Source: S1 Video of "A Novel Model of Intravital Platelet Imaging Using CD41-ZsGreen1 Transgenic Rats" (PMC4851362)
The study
The authors made transgenic rats carrying the green fluorescent protein ZsGreen1 under the control of the rat Cd41 gene, a gene of the megakaryocyte and platelet lineage. They want to use these rats to image platelets inside vessels of living animals, and to study arterial thrombosis and antiplatelet drugs.

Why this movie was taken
It is part of the preliminary imaging of the new rat line. A male CD41-ZsGreen1 rat was anaesthetised and its left saphenous artery surgically exposed; the caption mentions no injury or drug treatment. Single green channel (ZsGreen1, meant to label platelets), on a confocal laser microscope, one panel, 400 by 400 pixels, 241 frames. Fluorescence was measured every 0.05 s, so about 12 s in total if every measurement is a movie frame. No clock or scale bar is printed; the objective and scale for this movie are not stated. The vessel walls are not separately labelled.

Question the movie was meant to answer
What can be seen of the ZsGreen1 signal in a large artery of a living rat at this frame rate, and how does it behave over time?

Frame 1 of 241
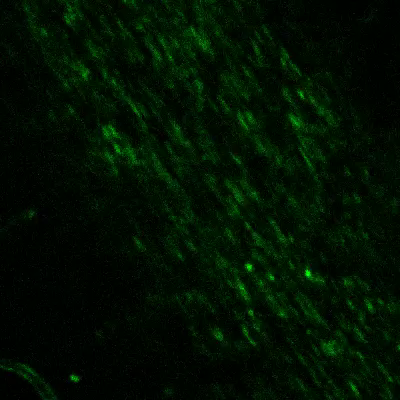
This is the saphenous artery of a living rat, a muscular vessel whose endothelium lines a lumen of fast, pulsatile blood, with smooth muscle, elastic layers and adventitia outside. Platelets are small, anucleate fragments shed by megakaryocytes. They normally circulate without sticking, because intact endothelium releases nitric oxide and prostacyclin and hides collagen from them. The Cd41 gene encodes integrin αIIb, half of the fibrinogen receptor that links activated platelets together, so its regulatory sequence should place ZsGreen1 in this lineage. The recording tests whether that signal can be followed in a large artery with no reported injury.

In this frame, a broad oblique band, probably the artery, carries many faint, elongated signals lying mostly along its length, plus a few brighter, compact ones. No dense mass resembling a thrombus is evident. The elongated signals could be platelets blurred by flow, but arterial blood may move far enough during a scan to smear single platelets beyond recognition. Aligned wall cells or autofluorescent wall fibres could look similar. The curved, double-edged strand outside the band is probably a connective-tissue fibre or small vessel. One frame cannot separate these: circulating platelets should be replaced from frame to frame, whereas wall structures or adherent platelets should persist.

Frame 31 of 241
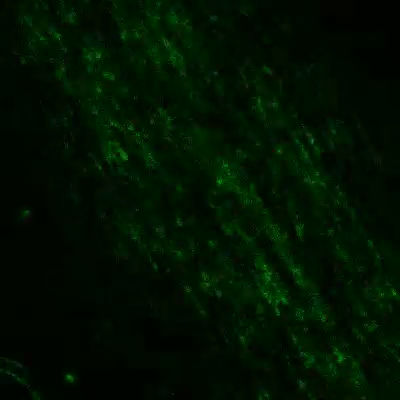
Blood is probably carrying labelled platelets through the artery in pulses, and the population in view is continually replaced. From about frame 5, the ZsGreen1 signals inside the band sharpen into compact dots every third frame, draw out or blur along the vessel in the next, and fade to haze in the one after. If each frame lasts 0.05 s, that cycle takes about 0.15 s, which fits a rat heartbeat. Pulsatile flow would cause it, because platelets smear more when blood moves fast while a frame is collected.

The two isolated spots and the curved strand outside the band stay recognisable. The spots swing together a short way and back twice, about 0.65 s apart, which is probably breathing. That movement is too slow and too small to explain the turnover, and this weakens the earlier idea that the elongated signals are fixed wall cells or fibres.

The view now is patchy and faint, between two of these states. Image compression is heavy through the middle of this stretch, so platelet number cannot be read. No signal persists and grows in the band, so there is no evidence of adhesion or thrombus formation, as expected over intact endothelium.

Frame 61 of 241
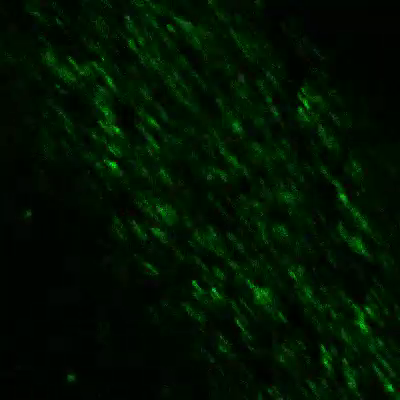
Platelets are probably surging and slowing with each heartbeat. Over about 1.5 s the ZsGreen1 signals across the whole lumen repeat one sequence: long streaks along the vessel, haze, then a dense field of bright, compact dots. The dots are clearest every third frame from frames 40 to 58, which suggests a beat of about 0.15 s, or roughly 400 per minute, if each frame lasts 0.05 s. The isolated spots outside the artery stay compact through every haze, so defocus or tissue motion alone is unlikely to cause this.

The dots probably mark a diastolic lull, when each platelet barely moves while the frame is collected and its light stays concentrated; faster flow spreads the same light into streaks or haze. The total signal from the lumen hardly changes between dots and haze, so the dim moments do not mean fewer platelets. This refines my earlier caution: individual signals, probably single platelets, can be resolved at slow moments, although compression still limits counting. No bright cluster stays put and grows, so there is still no sign of a thrombus.

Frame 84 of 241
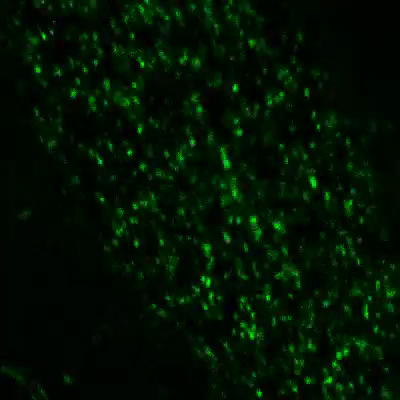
Platelets in the artery probably slow almost to rest again here, at the latest of a run of lulls. For about 0.5 s after the last view no frame catches a full field of dots: the ZsGreen1 signals keep cycling between streaks, haze and partly dotted mixtures. From frame 72 compact dots return every third frame, now filling the lumen from edge to edge within one frame of haze. Blood need not have flowed faster in the gap. The lulls now fall one frame earlier in the three-frame count, so the beat is probably slightly shorter than three frames and the lull was straddled between frames.

That rise from haze to dots is probably too fast and too widespread for new expression or adhesion. Slowing flow fits better, as each platelet's light is spread over less distance.

The two spots outside the artery shift and dim at this lull, but not at the three before it. They swing about every 0.65 s, probably with breathing, so focal movement does not set the dot rhythm. A few larger signals could be overlapping platelets or small aggregates; none stays attached.

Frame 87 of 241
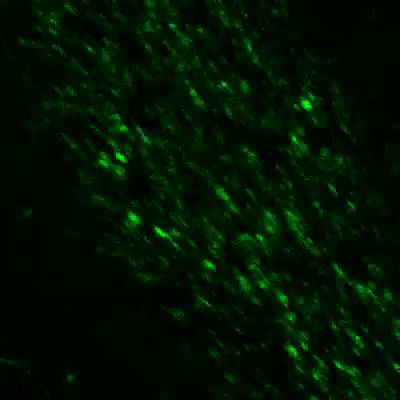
Platelets are probably swept through one heartbeat here: nearly at rest, then rapidly accelerated, then slowing again. Across consecutive frames, about 0.15 s in all if none were dropped, their ZsGreen1 signals change from compact dots to long streaks along the artery, then to dim haze, and now to shorter, brighter streaks. From the dots to the streaks the pattern shifts one way along the artery by about two platelet-image lengths, so the same platelets are picked up by accelerating blood. An anaesthetised rat's heart commonly beats 5 to 7 times a second, so this order fits a systolic surge between slower phases, although three frames cannot give its peak speed.

During the haze, the spots outside the artery stay compact and nearly in place, which supports flow blur over defocus for that fading. As the final frame is collected the spots jump sideways, probably with breathing, and the short streaks lie slightly askew to the vessel. Tissue movement may therefore be added to slow platelet drift here. The bright signals near one vessel edge cannot be traced through the haze to earlier dots, so they are probably newly arrived or overlapping platelets, with no evidence of adhesion.

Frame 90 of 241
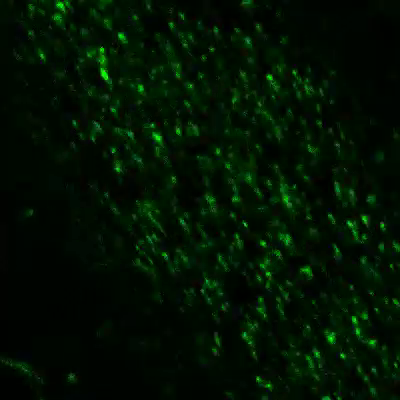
The platelets probably pass through another cardiac surge and slow down again. From short streaks, their ZsGreen1 signals lengthen, dissolve into haze one frame later, and then sharpen within a single frame into compact dots across the lumen. The two haze moments so far lie three frames apart. At 0.05 s per frame that suggests roughly 400 beats per minute, within the usual range for an anaesthetised rat, but two cycles this coarsely sampled cannot fix the rate.

As the short streaks lengthen, platelets across the lumen advance the same way along the artery, by two to three platelet-image lengths, before the haze hides them. The bright signals near one vessel edge move with them but less far, which fits slower blood near the wall rather than adhesion.

The final dots are smaller and more separate than the earlier short streaks, which fits near-standstill. Brief backflow, known in some limb arteries, could still hide within the haze, but the movement that can be followed is all in one direction.

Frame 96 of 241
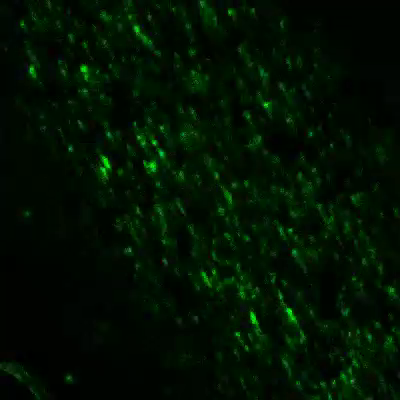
The heart probably drives the platelets through two more complete beats here. Their ZsGreen1 signals twice run from compact dots to long streaks along the artery, then to haze, and then back to dots within a single frame. Haze has now recurred every three frames four times running, which strengthens the earlier estimate of roughly 400 beats per minute, if each frame lasts 0.05 s and none were dropped. The three views per beat still cannot show the true flow waveform or peak speed.

The current dots are slightly more elongated than at the last two lulls. The scan may be catching a slightly different point in the beat, with platelets still drifting.

Just before this lull, two faint patches near one vessel edge lie close to where two bright groups now sit. They may be the same platelets moving slowly near the wall. The bright groups seen at the previous lulls have not stayed put, so adhesion remains unsupported.

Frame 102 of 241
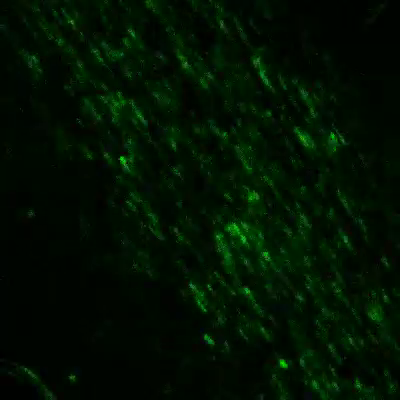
The heart probably drives another two beats here, but the timing of each view within the beat is shifting. Haze returns after three frames as before, yet the frames that caught dots at the last lulls now show short dashes, then thicker streaks. Platelets are therefore moving more during those scans, as expected if the beat is not exactly three frames long; a real change in flow is also possible.

As flow leaves the first lull, several bright groups near one vessel edge keep their spacing and move together a short way along the artery, while the spots outside stay still. This strengthens the earlier matches: they are probably platelets or small clusters drifting in slower blood.

In the last haze, a compact spot and a brighter patch barely move before the final frame, so that haze may include slowing platelets, not only the fastest flow. Neither is recognisable in place one frame earlier, so two frames of near-rest are not evidence of adhesion.

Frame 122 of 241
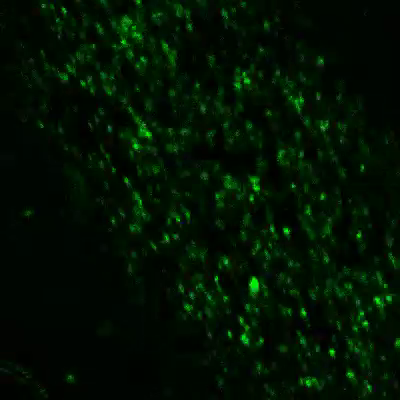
The platelets probably reach another near-complete lull here, after about 1 s in which the heart kept driving them at the same rhythm. For the first few frames no full field of ZsGreen1 dots is caught, only streaks, patches and mixtures. Dots then re-emerge at frames 107 and 110 and fill the lumen at 116, 119 and now, again every third frame but one frame earlier in the count than before. This supports a beat slightly shorter than three frames: the scan steps gradually across the beat, and the dimmer stretch shows lulls straddled between frames, not sustained fast flow or platelet loss. The last lull as sharp as this one came 38 frames ago, which fits 13 beats at about 410 per minute.

One body in the lumen is now clearly larger and brighter than its neighbours. It could be a large platelet, overlapping platelets, a small aggregate or platelets on a leukocyte. It is not recognisable at that size there three frames earlier, so it probably arrived with the flow, and nothing yet shows adhesion.

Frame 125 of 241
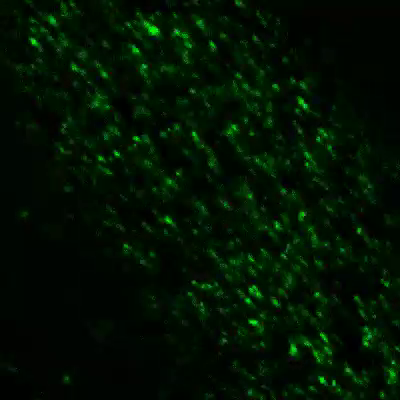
The heart probably drives the platelets through one more complete beat here, ending in another lull. Their ZsGreen1 signals pass from dots to long streaks along the artery, then to haze, then back to compact bodies, again three frames apart. Most are now short dashes lying across the vessel axis at a slight angle, not straight along it. The two spots outside the artery have swung to one end of their range and spring back in the next frame, and similar skewed shapes came with similar tissue jumps at earlier lulls. Breathing movement of the leg is probably adding a sideways shift to nearly resting platelets.

The large bright body has probably been carried away. A smaller, dimmer group lies almost where it was, but no compact body persists there through the streaks and haze, while the two spots outside the artery stay recognisable. An adherent aggregate should have persisted similarly if it stayed in focus, so this group is more likely newly arrived platelets. The tissue shift is unlikely to explain the streak-to-haze sequence, which continues at the same rhythm.

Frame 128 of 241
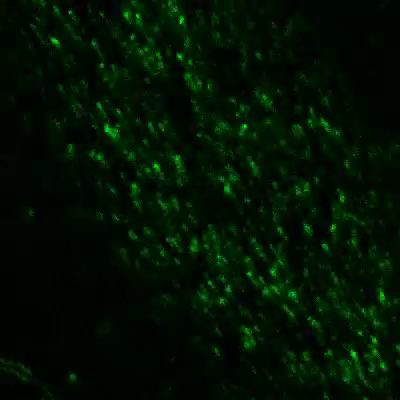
The heart probably drives the platelets through another full beat, with a surge followed by a slow phase. Their ZsGreen1 signals again go from short dashes to long streaks along the artery, then haze, then sharpen into compact dots and short dashes within one frame, keeping the three-frame rhythm. The remaining dashes suggest slow drift rather than complete rest.

The curved strand outside the artery, faint at the last slow phase, becomes clear during the streaks and stays clear as the platelets sharpen. The outside spots meanwhile swing back to their usual place. Platelet sharpening therefore does not require the focal or tissue position that dimmed the strand, which strengthens flow blur as the main cause. This swing has recurred about every 0.65 s, or roughly 90 times a minute, spanning four to five heartbeats, so it is probably breathing rather than the pulse.

The brightest groups of the previous slow phase are not recognisable in place, and the bright bodies now lie elsewhere. Platelets have probably been replaced by flow, with no sign of adhesion.

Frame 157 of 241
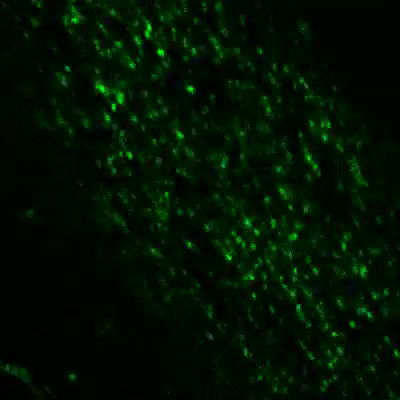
The platelets probably come close to rest again here, after about 1.45 s of repeated surges. Compact ZsGreen1 dots fill the lumen, rounder than the dashes of the last slow phase, so drift is probably less. A few elongated bodies near one vessel edge could be platelets still moving or small groups.

This lull comes 29 frames after the last, not a multiple of three. Lulls recur every third frame at the start of this stretch, become hard to catch around frames 137 to 145, then recur every third frame again, one frame earlier in the count. The heart therefore probably beats slightly faster than once every three frames: ten beats in 29 frames, about 410 per minute if none were dropped.

From frames 142 to 146, a clumped bright group appears to stay at nearly the same place in the lumen through more than one beat while its neighbours are replaced, and then it is gone. It could be platelets or a small aggregate in slow near-wall blood, brief wall contact, or successive arrivals. The other bright bodies do not stay, so there is no lasting adhesion.

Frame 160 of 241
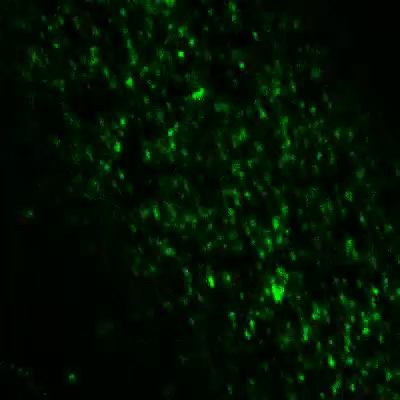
The heart probably drives the platelets through another full beat, again about three frames long. Their ZsGreen1 signals pass from dots to long streaks along the artery, then haze, and then sharpen within one frame into dots and short dashes. Many dashes tilt differently from the streaks, so residual motion during the scan is probably still distorting platelet shape.

A large, bright body now stands out in the lumen. It is not recognisable there at the previous lull, but a faint brighter patch lies almost there in the haze. It could be a small aggregate, overlapping platelets or platelets on a leukocyte, slowing near the wall or arriving by chance. Two such views do not show adhesion.

The curved strand outside the artery fades across the interval while the outside spots stay nearly in place. Platelets blur and resharpen meanwhile, so this fading does not follow their cycle; slower tissue movement, perhaps breathing, could cause it.

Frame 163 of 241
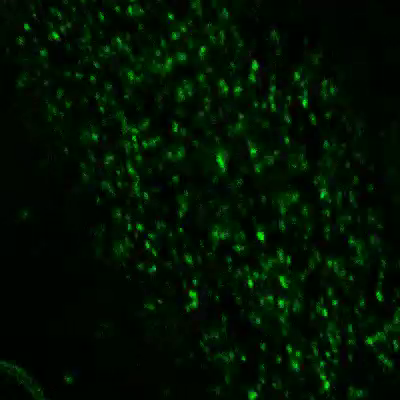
The heart probably drives the platelets through another complete beat, and the large bright body is carried off with them. Its ZsGreen1 signal gives way to an elongated bright patch slightly farther along the artery as the neighbouring signals become streaks, which fits a body picked up by accelerating blood. Haze follows, and when dots return only ordinary small signals lie near its old place. A faint patch there during the haze is too indistinct to identify, so transient slowing near the wall remains possible, but stable adhesion is unlikely.

The three-frame rhythm continues, and the compact signals again suggest near-rest, with slight elongation from residual motion.

The curved strand outside the artery is faint, clear, fainter and then clear again, without a settled rhythm, while the outside spots shift and dim towards the end, as they do about every 0.65 s. Breathing probably causes that slower swing; the pulse adds a smaller shift of the same spots. Platelets sharpen with the strand faint or clear, so flow still best explains their blur.

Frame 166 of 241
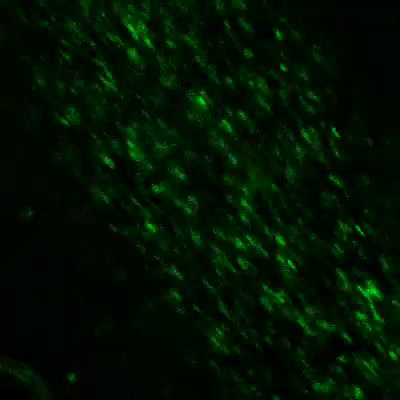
The heart probably drives the platelets through another surge, but this time the view three frames on catches them elongated. Their ZsGreen1 signals pass from compact dots to long streaks and then haze, yet return as short streaks instead of dots. These streaks lie slightly askew to the vessel, and the spots outside the artery jump sideways in this frame. The same combination appeared at earlier lulls, most clearly at frame 87, so breathing movement is probably adding a sideways shift to platelets near their lull. It may not account for the whole streak length, so faster drift at this point of the breath is also possible. The gradual slip of the beat is too small over three frames to explain such a change by itself.

The spots stay compact and dim slightly, while the curved strand fades, which fits a small change of focus with the same movement.

Bright groups in the lumen, including one near the vessel edge, have no compact counterpart in place during the haze. They are probably new arrivals or overlapping platelets, with no evidence of adhesion.

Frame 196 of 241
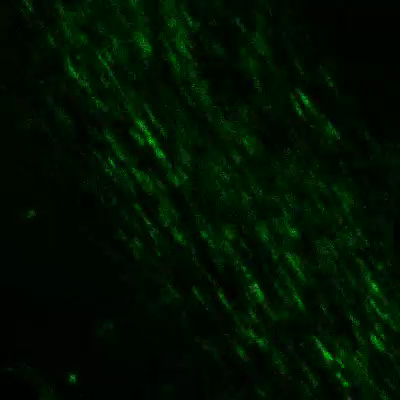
The heart probably keeps driving regular surges here, and the platelets are now caught accelerating out of a lull. Over about 1.5 s their ZsGreen1 signals go from short streaks to haze, long streaks, short streaks, mixed dots and haze, dim patches, and finally long streaks along the artery. These views are five frames apart, so their order is not that of a single beat.

Thirty frames is a multiple of three, yet the pattern lands about one step later in the beat. Ten beats per 29 frames predicts that shift, which strengthens the estimate of about 410 per minute, although the sampling still allows other rates.

In the mixed view and now, the clearest signals lie mostly toward the vessel edges, with a hazier centre. Slower blood near the wall could cause this, but so could focal depth or uneven platelet numbers. The outside spots persist, while no bright body in the lumen stays put, so visible adhesion remains unsupported.

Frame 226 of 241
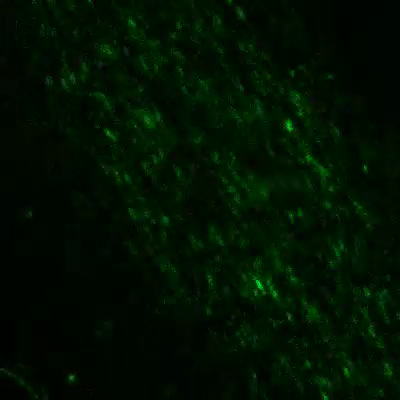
The heart probably keeps driving platelets through regular surges and lulls, with the current view catching a transition between them. Over about 1.5 s, views five frames apart show ZsGreen1 as streaks, a dense field of dots, haze, streaks, dots and short dashes, a partly hazy mixture, and now faint dashes and patches. The dense dots about 10 s into the recording show that labelled platelets remain plentiful, so the dim views need not mean loss or bleaching.

Dots recur every third frame from 198 to 216, then no frame catches a full field of them for about half a second. This is the same fading of the lull seen before, when the scan straddles it. At about 410 beats per minute the present frame should fall between streaks and haze, about a quarter of a beat later than the streaks 30 frames ago, and its faint patches fit that. The rate therefore appears steady.

A short streak near one vessel edge stays distinct during the haze, probably a platelet in slower near-wall blood. The brightest body now lies close to an earlier streak's position but is not recognisable there in the intervening haze views, so adhesion remains unsupported.

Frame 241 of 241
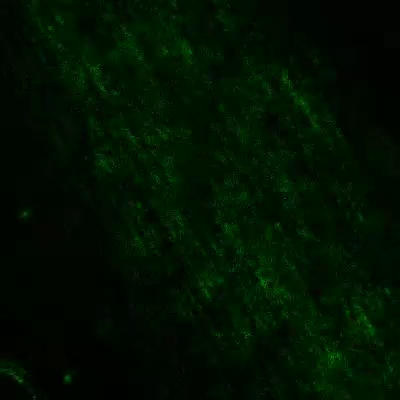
The heart probably drives the platelets through about five more beats, and the recording ends during fast flow. Their ZsGreen1 signals pass from faint dashes into a field of dots one frame later, then through streaks and skewed short dashes, and from frame 233 fill the lumen as bright dots in three views spaced three frames apart. Two frames after the last of these, only haze remains, while the spots outside the artery stay compact. Fast flow spreading each platelet's light fits this better than sudden platelet loss or bleaching.

The sharpest of these lulls comes 38 frames after the sharpest one at about 10 s, the same spacing as between sharp lulls earlier. The short dashes seen at this point in the count 15 frames ago have become haze, as a steady slip predicts. This supports about 410 beats per minute, if no frames are missing.

A large bright body in the second dot view has a close match slightly farther along the artery in the third. It could be slow-moving near the wall or a chance replacement, but no compact body remains there in the final haze. No accumulating thrombus is visible by the end, consistent with non-adhesive endothelium.

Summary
The heart drives platelet-bearing blood through the saphenous artery in pulses, and ZsGreen1 in the platelets probably makes the slowing and surging visible. In each beat the signals form compact dots across the lumen, stretch into streaks along the artery, blur into haze and sharpen again, as from 4.15 s. The cycle lasts just under three frames, so the lull slips one frame earlier in the count about every 2 s. If each frame lasts 0.05 s and none are missing, the rate is steady at about 410 beats per minute. The lumen's total signal differs by only about 2% between dots and haze, so flow spreading each platelet's light best explains the fading. Spots outside the artery swing about 92 times a minute, probably with breathing, with a smaller shift at the beat. Dense dots returned after 10 s, so labelled platelets remained plentiful. No thrombus accumulated; in the same study's vehicle-treated FeCl3 movie, masses stayed put and grew over minutes.

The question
The movie answers the question largely. Abundant ZsGreen1 signals, probably platelets, can be seen across a large artery, and small bodies resolve individually when blood slows (frames 84 and 163). Faster flow draws them into streaks or haze (frames 85, 86 and 241). Platelets at a lull can be followed as a pattern for one frame, moving one way by about two platelet-image lengths; by the next lull, three frames later, the pattern has been replaced. Three views per beat are too few for peak speed, but the slow slip of the beat gives its rate and the order of its phases. Compression limits counting, and this single channel cannot prove that every signal is a platelet.

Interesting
First, platelets nearly stop within each beat, and at some lulls their dashes tilt away from the vessel axis (frames 87, 125, 166). The tilt follows the sideways breathing movement of the tissue, and every lull-to-streak shift that can be measured is in the same direction. Breathing is therefore a likelier cause than backflow, although reversal hidden within the haze cannot be excluded. Doppler ultrasound or fast line scans with ECG and breathing traces would test it.

Second, unusually large, bright bodies appear, as at frames 122 and 160, then leave. They could be small aggregates, platelets on leukocytes, large young platelets or overlaps. Their passage is likely, their identity unknown. Leukocyte and platelet-age labels, faster imaging and an αIIbβ3 blocker could separate these.

Third, platelets drift less far near one vessel edge, as slower near-wall blood would, and a bright group seems to linger for about 0.2 s (frames 142–146). Confidence is moderate for the slower edge and low for the lingering, which could be wall contact or successive arrivals. Faster imaging with labelled endothelium, with and without blocking platelet GPIb, would distinguish slow flow from tethering.

